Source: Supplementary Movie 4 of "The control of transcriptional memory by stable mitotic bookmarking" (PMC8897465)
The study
The authors ask whether the transcription factor GAF (GAGA factor) stays on its target genes through mitosis in early Drosophila embryos, and whether this matters for transcription after division. They use fixed and live imaging, genome-wide binding maps and GAF knockdown.

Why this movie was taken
It follows one GAF target gene, scylla, in a wild-type embryo without knockdown. 24 MS2 repeats were inserted into the 3'UTR of the endogenous gene. Red is His2Av-mRFP, a histone that labels nuclei and chromosomes. Green is MCP-eGFP, which binds MS2 RNA; bright nuclear spots report sites of scylla transcription. Single panel, maximum projection of a confocal stack (21 planes, 0.5 µm apart), middle of the dorsal side, from nuclear cycle 13 to the appearance of germ band extension. The printed clock, apparently h:min:s, runs from 00:00:00 to 01:06:20, about 10 s per distinct frame; the methods give 5.45 s. Stated scale bar 5 µm.

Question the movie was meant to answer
When and in which dorsal nuclei is scylla transcribed during these stages, including around mitosis?

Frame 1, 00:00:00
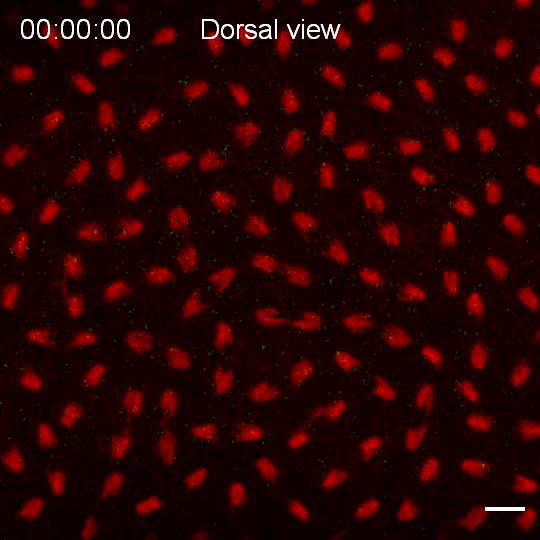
The system is the syncytial Drosophila blastoderm, where nuclei share one cytoplasm and divide almost in synchrony just under the embryo surface. In these cycles DNA replication and mitosis follow each other within minutes, so a zygotic gene has only a short interphase for transcription, and chromosome condensation halts it at each division. Nuclear cycle 14 is much longer; the membrane then encloses the nuclei as cells and the zygotic genome is broadly activated. Here the endogenous scylla gene reports its own activity: nascent RNA carrying MS2 loops gathers MCP-eGFP into a spot at the locus, while His2Av-mRFP marks chromatin. The experiment asks when each dorsal nucleus starts scylla and how transcription resumes after mitosis, the step at which GAF retained on chromosomes might help.

The nuclei are now finishing a division, probably mitosis 12, since the film is said to begin at cycle 13. Their chromatin is in compact, elongated masses, many paired as sisters, and several pairs are still joined by thin histone-positive strands, as expected of late-segregating chromosome arms in late anaphase or telophase. No nucleus shows a convincing transcription spot. The faint MCP-eGFP specks lie mostly between chromatin masses and look like background, so scylla appears silent, as expected for condensed chromosomes.

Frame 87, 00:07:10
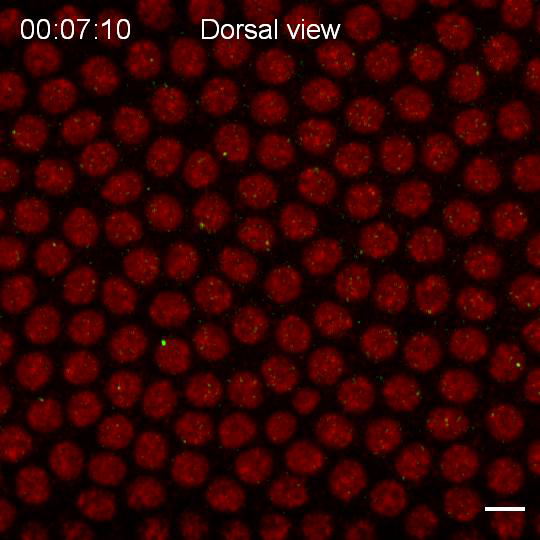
The nuclei have entered interphase of cycle 13, and some have now started scylla. Their chromatin decondensed quickly: compact masses rounded up within about a minute, His2Av dimmed and evened out by about 2:30, and nuclear area grew about threefold before levelling off near 5:30 to 6:00. This fits re-formed envelopes importing protein, which should restore access for transcription factors and polymerase. Histone texture has since become patchier, perhaps from chromatin reorganising during replication or early recondensation. Two adjacent nuclei, probably the sisters still tethered by a histone strand at about 0:50, instead shrink from about 5:00, so their failed separation has probably damaged them.

The first MCP-eGFP spots that hold their place appear at about 5:20 to 5:50 in a few scattered nuclei. One nucleus gains a strong spot at its edge by 6:20 to 6:40, and by 7:10 about ten nuclei, under a tenth of those in view, carry one. Scylla therefore lags the opening division by more than five minutes and starts unevenly among neighbours at the same cycle stage, probably because promoter firing is stochastic and each spot needs time to accumulate MS2 RNA. Regional differences in activating input could also contribute, but the spots are too few to reveal a pattern.

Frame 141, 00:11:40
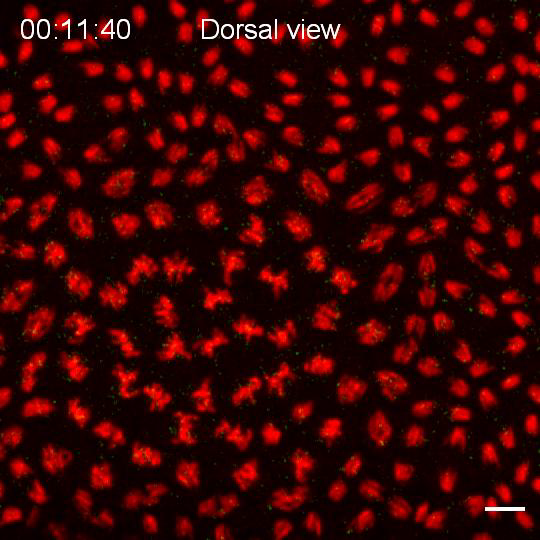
The nuclei have ended cycle 13 and are going through mitosis 13, which erases the brief scylla activity. Activation kept spreading first: MCP-eGFP spots rose to roughly a quarter of nuclei by about 9:00, most of them in the middle and lower field. Some spots persisted as chromatin became granular, so transcription lasted into prophase. By 10:10 clear spots were gone. Condensation probably evicts polymerase and aborts nascent transcripts, and envelope breakdown also lets nuclear MCP-eGFP disperse. The patchy histone seen earlier now looks more like early condensation.

Division sweeps through the shared cytoplasm as a wave. The upper and right-hand nuclei condensed first and now have separated, compact sister chromatin, while a central-left group still has metaphase-like chromosomes, with anaphase figures between them. In other work such waves reflect spreading Cdk1 activity. Spots lasted longest mainly where nuclei entered mitosis late, so cycle timing may partly shape the pattern.

The two shrunken nuclei do not divide normally. They stay dim and smooth until about 10:40, while all their neighbours have condensed, then become bright, compact masses by 11:10 without chromosome arms, a metaphase plate or sisters. They may have failed to assemble a working spindle, as expected of damaged nuclei.

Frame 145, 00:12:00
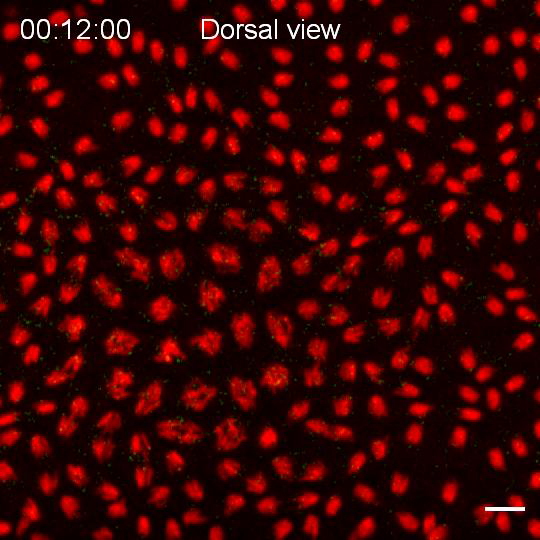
The last dorsal nuclei are now leaving metaphase, so the wave of mitosis 13 has closed in on the central-left group within about 20 s. Most of that island of metaphase-like plates has become elongated or ring-like early-anaphase figures, and the nuclei around it are already sister pairs. Separation is fast: several single anaphase figures at its upper edge became two distinct chromatin masses within about 10 s of clock time.

This timing fits each nucleus activating APC/C locally, with separase then cutting cohesin and spindles pulling the sisters apart, though those molecules are not labelled here. Nuclei that divided earlier, above and to the right, have drawn in their trailing arms and look smoother and more compact, as expected in telophase, but have not yet swollen.

No nucleus shows a convincing scylla spot. The weak MCP-eGFP specks lie both over and between chromatin masses and do not persist at one site, so scylla still appears silent.

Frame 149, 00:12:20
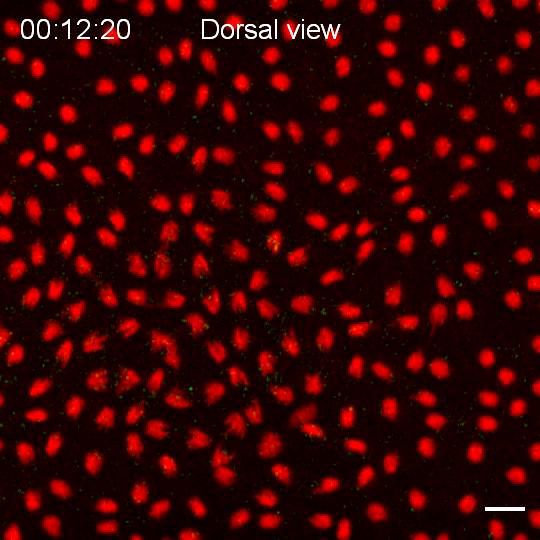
Mitosis 13 is now nearly complete. The last central-left nuclei have pulled their chromosomes apart, replacing the ring-like figures of 20 s ago with sister masses. Their ragged arms point back toward the former midzone, and one pair is still joined by a thin histone strand, as expected in late anaphase. Two smooth masses below this group are the nuclei that shrank during cycle 13: they still show no split into sisters, so they are not simply late. Nuclei that divided earlier have become rounder and smoother, continuing into telophase.

The whole nuclear layer also spreads outward from this last-dividing group: nuclei above it move upward by more than one nuclear spacing, while those beside and below it shift outward. Because direction depends on position, simple embryo or stage drift cannot explain it. Elongating anaphase spindles probably push neighbours through their asters and shared cytoplasm; in other embryos, collective nuclear displacements follow the anaphase wave (PMC3813724).

Scylla remains silent: MCP-eGFP specks are scattered, and the brightest lies between chromatin masses.

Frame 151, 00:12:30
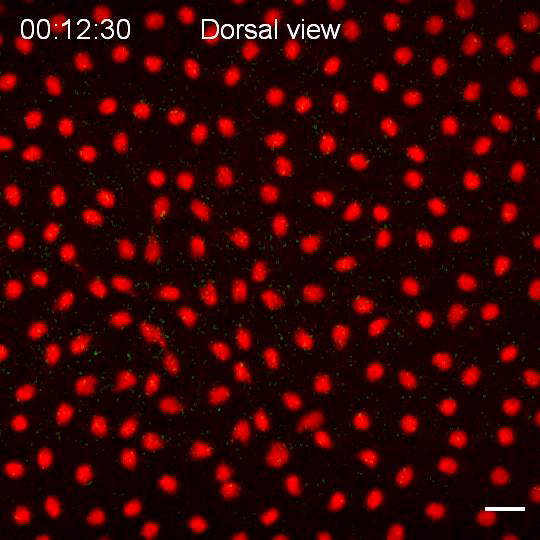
The last-dividing dorsal nuclei are passing from late anaphase into telophase, so mitosis 13 is finishing across the field. Within 10 s most of their sister masses have drawn in the ragged arms and become smooth, compact ovals, probably as trailing arms catch up and anaphase chromatin compacts further. A few lag: one pair, tangled before, has now separated but keeps a histone-positive connection, and a faint strand still runs between another pair. These are probably late-resolving arms. The two nuclei that failed to form metaphase plates remain single and larger than the daughters around them, one round and one elongated, as expected if they kept an undivided chromosome set.

The outward flow continues, and nuclei farther from the last-dividing group move more, so the layer is stretching rather than drifting. Their nearly unchanged neighbour arrangement suggests that shared cytoplasm or cortex carries them, probably driven by elongating spindles.

Scylla still looks silent. One MCP-eGFP speck lies on a nucleus's trailing edge, but had no clear counterpart there 10 s earlier, and a previous bright speck on another nucleus has vanished, which argues for background.

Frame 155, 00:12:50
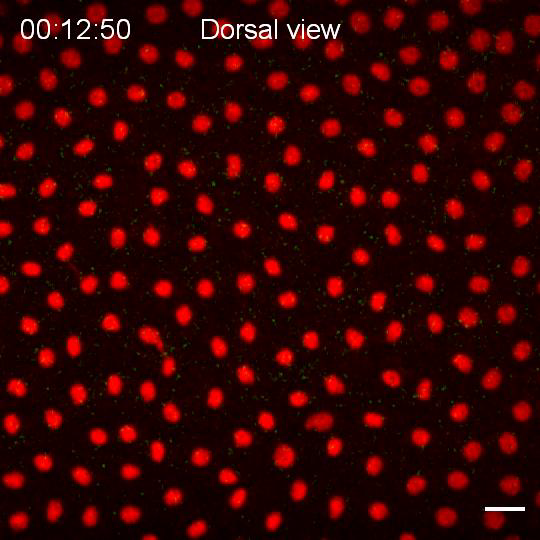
The nuclei that divided first are now leaving telophase and entering cycle 14, so the order of the mitotic wave is repeated as a wave of nuclear reassembly. Along the upper and right-hand margins, chromatin has become larger, rounder and dimmer in 20 s, as His2Av spreads through a growing volume. Depth could dim these nuclei, but not readily enlarge them; re-formed envelopes importing protein probably drive the swelling. The last-dividing nuclei remain small and bright, though their ragged arms have now been drawn in.

Some nuclei still look abnormal. One pair keeps its histone bridge and another a fainter strand, suggesting incompletely resolved chromatids. The two large masses below remain undivided; since they never formed plates, they have most likely skipped this division rather than lagged in it.

The outward stretch has almost run out: nuclei move only a small fraction of a spacing in the last 10 s, as expected when spindles finish elongating. Scylla shows no convincing reactivation even in the swelling nuclei: the weak MCP-eGFP specks over chromatin resemble those elsewhere.

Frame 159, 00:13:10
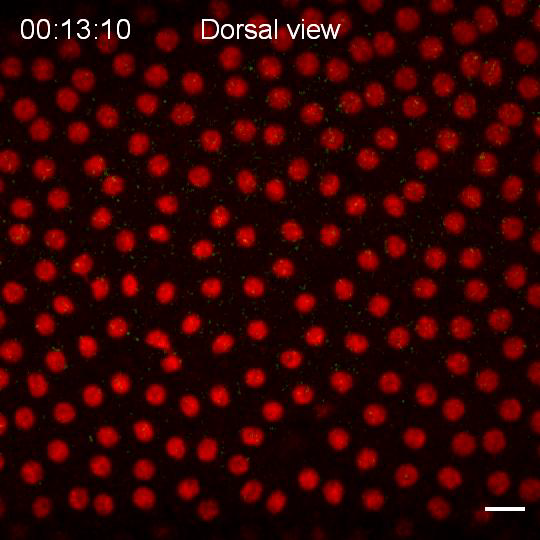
Nuclear reassembly has now spread across the dorsal field, so nearly all nuclei are entering cycle 14. Even the last-dividing nuclei have become rounder and larger with dimmer His2Av, while the upper and right-hand ones remain ahead. This probably reflects continued import and chromatin decondensation.

The outward flow has reversed: nuclei above move down, those below move up, and both flanks move inward. Bridged sisters also draw closer. Spindle disassembly probably relieves the pushing, letting elastic cortex and cytoskeleton recoil.

The two undivided nuclei have almost vanished from the surface layer, leaving a gap and one faint remnant. Having shrunk in cycle 13 and failed to divide, they are probably being expelled into the yolk, as isolated cortical nuclei are in other embryos (PMC13197460), a quality-control step. Most of these changes appear in the last 10 s, when nuclear area rises by about a quarter, so a skipped interval or refocusing may exaggerate their speed.

Scylla still shows no convincing reactivation. One bridged sister keeps a weak speck for two frames, too little to distinguish from background.

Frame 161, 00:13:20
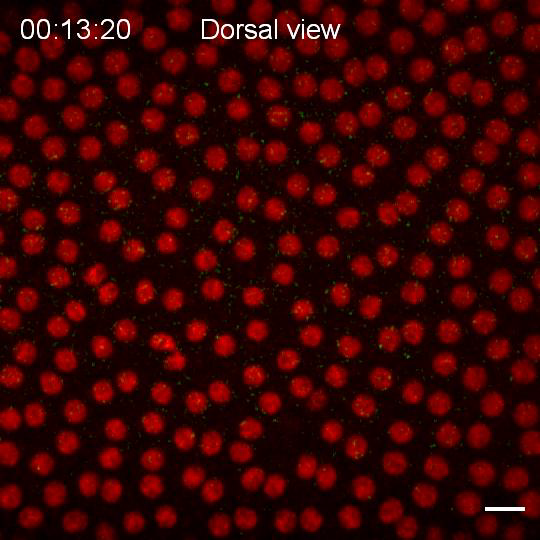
The dorsal cortex is still recoiling after mitosis 13, and the pull is now clearly centred on the last-dividing group. Nuclei there barely move, while those above descend, those below rise and both flanks move inward, in places by nearly a nuclear diameter. Neighbour order is kept, so a stretched, elastic cortex and cytoskeleton probably carry the nuclei back as spindle forces fade.

Nuclear reassembly continues, with His2Av dimmer and nuclei slightly larger, including late dividers. The bridged sisters move closer still and one looks lobed, suggesting its chromatin has not rounded up normally.

Of the two undivided nuclei, one has gone completely and the other is a dim, mottled remnant beside the gap, slightly clearer than 10 s ago. Small focus changes could cause that flicker, but its neighbours remain bright, so it probably lies deeper than they do.

More MCP-eGFP specks now lie over nuclei, but they are weak and often several per nucleus, unlike one dominant locus. MCP-eGFP re-entering nuclei may contribute; scylla reactivation is not yet convincing.

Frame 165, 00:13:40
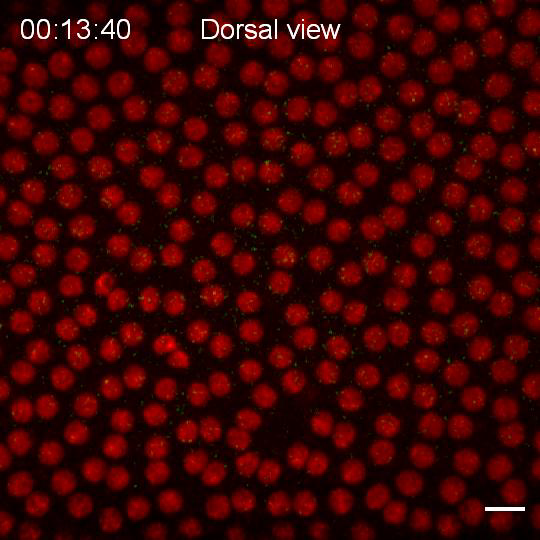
The dorsal cortex keeps recoiling toward the group that divided last, while cycle 14 nuclei continue to reassemble. Nuclei at the centre barely move, whereas those above descend about one nuclear diameter in 20 s and the flanks and lower nuclei move inward. The upper nuclei travel slightly less in the second 10 s, a hint that elastic tension is running down. Nuclei also swell and His2Av dims across the field, consistent with continued import and decondensation.

The faint nucleus beside the gap has now nearly faded out over two frames, which strengthens the case for its sinking. The bridged sisters now almost touch and stay unusually bright, so their chromatin lags in decondensing. To their upper left, the pair that kept a faint strand after anaphase also comes together, and one of its sisters has become crescent-shaped around a dark hollow, so this second bridged pair is reassembling abnormally too.

Scylla is still not convincingly reactivated: one nucleus above the centre shows a strong MCP-eGFP spot for a single frame, then loses it, and other specks remain multiple per nucleus.

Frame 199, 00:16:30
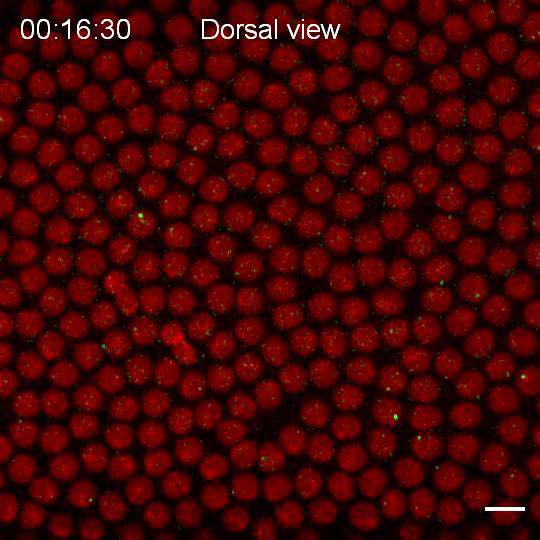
Scylla is now restarting in cycle 14, in only a few dorsal nuclei. A nucleus above the bridged sisters gains an MCP-eGFP spot by 15:30 to 15:40 that brightens by 16:00 and persists at the nuclear edge at 16:30, unlike the earlier flickering specks. From about 16:00 to 16:20 several nuclei toward the lower right also gain strong spots that hold their place for several frames.

The first spot follows local anaphase by roughly 3.5 minutes, against more than five for the first lasting spots in cycle 13. Retained GAF could speed this restart, but one nucleus proves little, and stronger activating input would also fit.

Nuclei swell and His2Av dims, mostly before 15:00, so reassembly largely precedes transcription. The recoil has settled into more even spacing. The gap left by the two undivided nuclei narrows but is not refilled, which favours their loss from the surface. The crescent nucleus and its sister now form a continuous two-lobed mass, so both bridged pairs have failed to separate.

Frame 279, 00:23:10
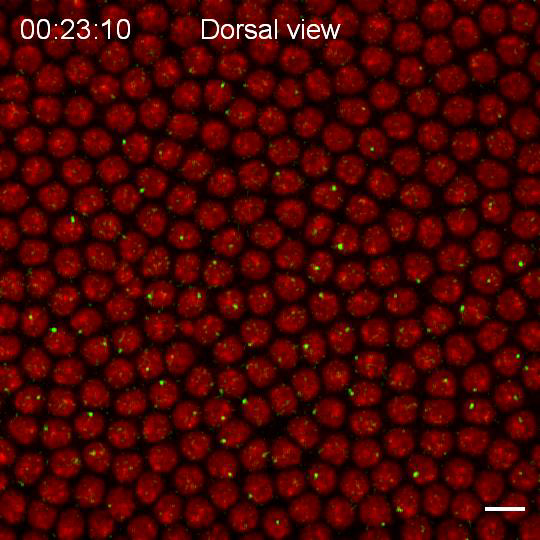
Scylla activation spreads quickly through the dorsal nuclei in early cycle 14, from a few to roughly a third or more at any one moment. The lower-right cluster gains more strong MCP-eGFP spots by 17:40 to 18:40. Spots then appear across the centre and lower left, while several early ones weaken or vanish by about 20:00 to 21:00. About two-thirds of nuclei have lit at some point by now, so most loci probably become competent and fire in bursts out of step with each other, although spots drifting in depth could add to the flicker.

A regional pattern is now clear: nuclei in the middle and lower field are active several times more often than those in the upper third. The right side left mitosis early, which could explain its head start, but the upper nuclei also divided early and remain sparse. Cycle timing alone is thus insufficient; regional activator input, or mother-to-daughter memory through GAF, could contribute, and lineages would have to be traced to tell.

Both bridged pairs shrink and fade to small fragments, which supports removal of badly segregated nuclei from the surface. Surviving nuclei develop brighter His2Av patches, probably heterochromatin compacting into chromocentres as this long interphase proceeds.

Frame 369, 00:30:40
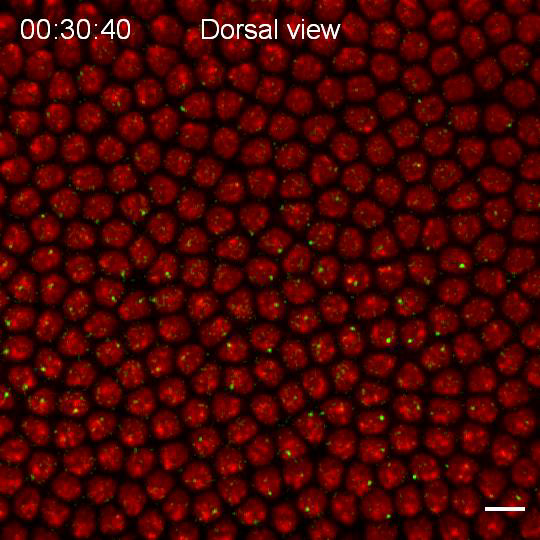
Scylla reaches its peak and begins to ease. From about 24:00 to 28:00 a third to a half of nuclei carry an MCP-eGFP spot at any moment, then the share falls by about a quarter by 30:40. Taken together, roughly three-quarters or more of the nuclei have been active at least once, so the gene is not confined to a fixed minority: loci probably switch between active and quiet periods. Depth changes could mimic some losses.

The regional bias holds. Upper nuclei remain mostly quiet, while about a third to a half of the middle and lower nuclei are active, most of all at the left and centre. MCP-eGFP specks are only modestly fewer in the upper nuclei, so imaging depth may exaggerate the difference but is unlikely to explain all of it. Because this bias outlasts the staggered mitotic exit by many minutes, sustained regional input looks more likely than cycle timing alone. Mitotic memory could affect the start, but would less readily explain this late pattern.

Nuclei become less round, and their His2Av patches sharpen, extending the chromocentre-like reorganisation. Crowding or cytoskeletal forces of cellularization may deform them, though membranes are unlabelled. The last fragments of the left bridged pair disappear, leaving a gap, further evidence that the surface layer has eliminated these nuclei.

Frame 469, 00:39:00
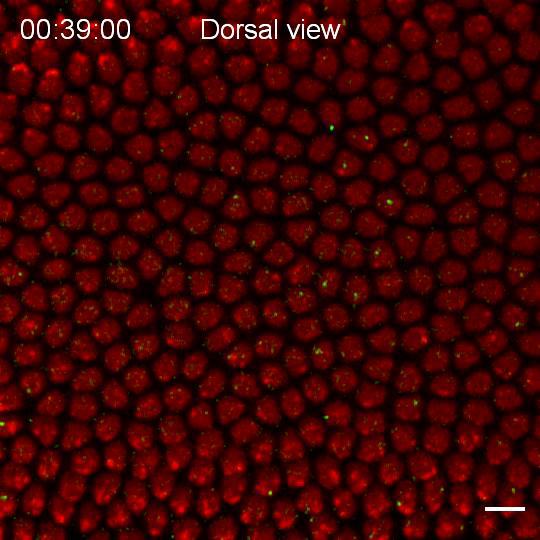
Scylla is being turned down in mid-cycle 14. The share of nuclei with a clear MCP-eGFP spot roughly halves by 34:00 and falls below about a tenth by 39:00, with no mitosis to explain the loss. Reduced activator input or incoming repression may lower how often loci fire. The decline is broad: the middle and lower nuclei lose most of their spots, while a few in the upper centre and right-hand half carry bright ones. The upper third as a whole is still the least active, so the regional difference shrinks rather than reverses.

Nuclei are probably elongating along the apical-basal axis during cellularization. At the upper-left and lower margins, where curvature gives an oblique view, many look taller, with bright His2Av patches often at their outward ends. This fits chromocentres held apically, the Rabl arrangement known at this stage (PMC8116211). Central nuclei lose their bright patches over the same minutes as spots decline, perhaps because their apical ends leave the imaged depth; that could also hide some scylla spots. A companion embryo viewed ventrally loses its spots at a similar age in cycle 14, however, so depth is unlikely to be the whole cause.

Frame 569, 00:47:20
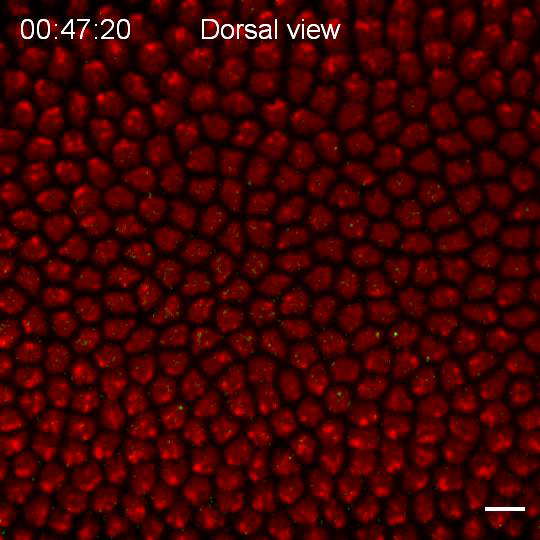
Scylla is now almost silent across the dorsal nuclei. Scattered MCP-eGFP spots persist through about 41:40, and from about 43:00 to 47:20 only a handful remain at any moment, two of them close together right of centre. The upper-centre spots that stood out at 39:00 are gone, so they marked late bursts rather than a lasting domain. Falling promoter firing, through lost activation or new repression, is the likely cause. Bleaching or a depth change could contribute: in the Rabl arrangement chromosome arms lie below the apical chromocentres, so scylla could sit deeper.

The nuclear layer is also starting to move. Nuclei throughout the field shift downward, the upper ones by about one nuclear spacing and the lower ones by about half that, mostly after 43:10, so the layer is being slightly compressed as well as carried. Nuclei become more angular and tightly packed, largely closing the gap left by the lost nuclei. Apically placed His2Av patches now appear farther in from the margins, probably because nuclei tilt or change depth. Late cellularization or early gastrulation forces could drive this, but membranes are unlabelled.

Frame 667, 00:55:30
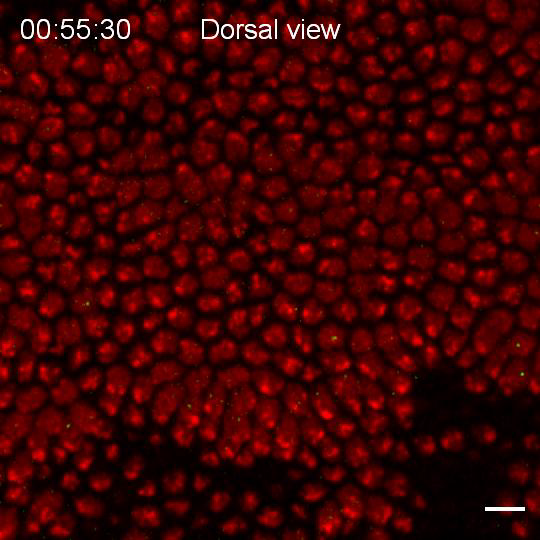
The dorsal epithelium has begun folding and sliding, so gastrulation is under way. A nucleus-poor zone enters at the lower right by 51:20 and by 55:30 splits the lower field, with smaller, scattered nuclei beyond it. Nuclei on its near side become elongated and point toward it, as expected of cells tilting into a fold.

Movement starts below: until about 51:00 the lower nuclei move up by about one spacing while the upper ones stay nearly still, so the tissue between is squeezed. Then almost the whole field slides upward together, by about two and a half spacings up to 54:10 and more than one and a half in the next 80 s. Such a uniform slide is more like a sheet, or the whole embryo, rolling past the objective than a graded local push. Mesoderm internalization, which stretches dorsal cells in other embryos (PMC4846315), or germ-band extension could also pull or push the sheet; the embryo's axes are not marked here. Elsewhere, uneven nuclear sizes suggest that nuclei now lie at different depths.

Scylla stays nearly silent, with rare bursts. The pair of spots right of centre is gone by 50:00; two strong MCP-eGFP spots appear near the fold by about 54:10 to 54:30, and one rides with its nucleus to 55:30. Central nuclei regained bright His2Av patches by 50:00, supporting a depth change, yet few spots returned with them.

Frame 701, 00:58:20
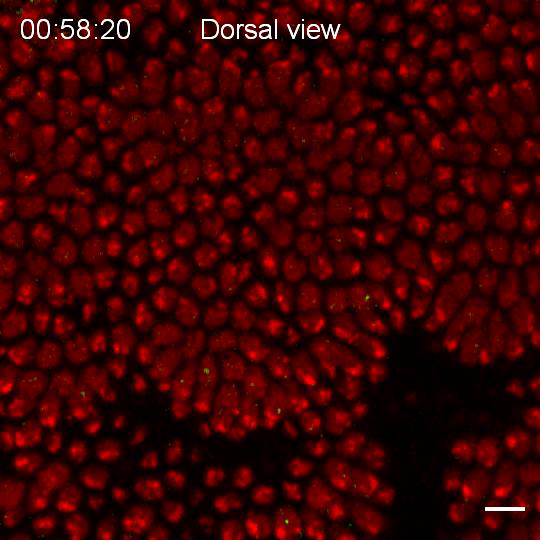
The dorsal epithelium keeps folding while it flows. Small nuclei that bridged the right-hand furrow disappear one after another and are almost gone by 58:20, probably carried below the imaged depth as the fold deepens. Nuclei along the near rim, now also on its right flank, lie on their sides with bright His2Av patches at the tips facing the furrow. This fits apical chromocentres and cell apices turning into the fold. Upper nuclei move about two spacings upward, but those below the rim less than one, so the earlier uniform slide has become graded. Pushing by the germ band alone would not predict that the tissue ahead outruns the rim; stretching or uneven tilting may contribute.

Scylla picks up slightly, to a handful of lasting MCP-eGFP spots at a time, many of them in tilted or side-on nuclei near the furrow. One elongated rim nucleus holds a spot from about 57:20 to 58:20, away from its chromocentre tip, and a neighbour shows a fainter one in a similar position. This side view supports scylla lying basally, so depth may have hidden some central spots.

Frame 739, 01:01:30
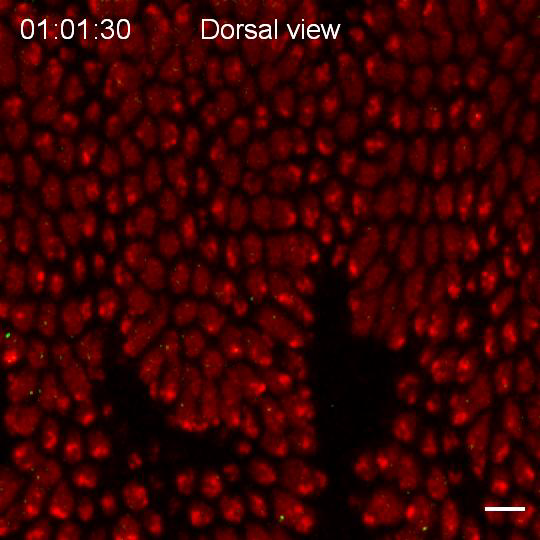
The dorsal epithelium now moves strongly sideways while its upper part keeps moving upward. Tissue to the right of the deep furrow shifts left by two to four nuclear spacings, most in its lower part, the furrow's left wall by roughly two, and nuclei at the far left by less than one. At the same time the upper nuclei move up by about two spacings, while the lower field hardly moves vertically and its right end starts to move down. The tissue is therefore shortening across the furrow and lengthening along it: the tongue between the two furrows narrows, the right furrow closes toward a slit and reaches farther up, and nuclei above and right of it look narrower, in upright rows. In other embryos, tissue ahead of the extending germ band is compressed in this way (PMC12527948), so a germ band advancing from the right is a good candidate; the embryo rolling may contribute but would not alone explain the narrowing. Furrow walls stay lined with bright His2Av tips, so apices probably still face inward.

Scylla remains limited but has recovered a little: up to about ten nuclei carry lasting MCP-eGFP spots near 01:01:00, several along the left margin. Two elongated rim nuclei kept theirs for about three minutes or more, with flicker, and both are dim or lost by 01:01:30 although the nuclei still lie side-on. This points to bursting rather than depth.

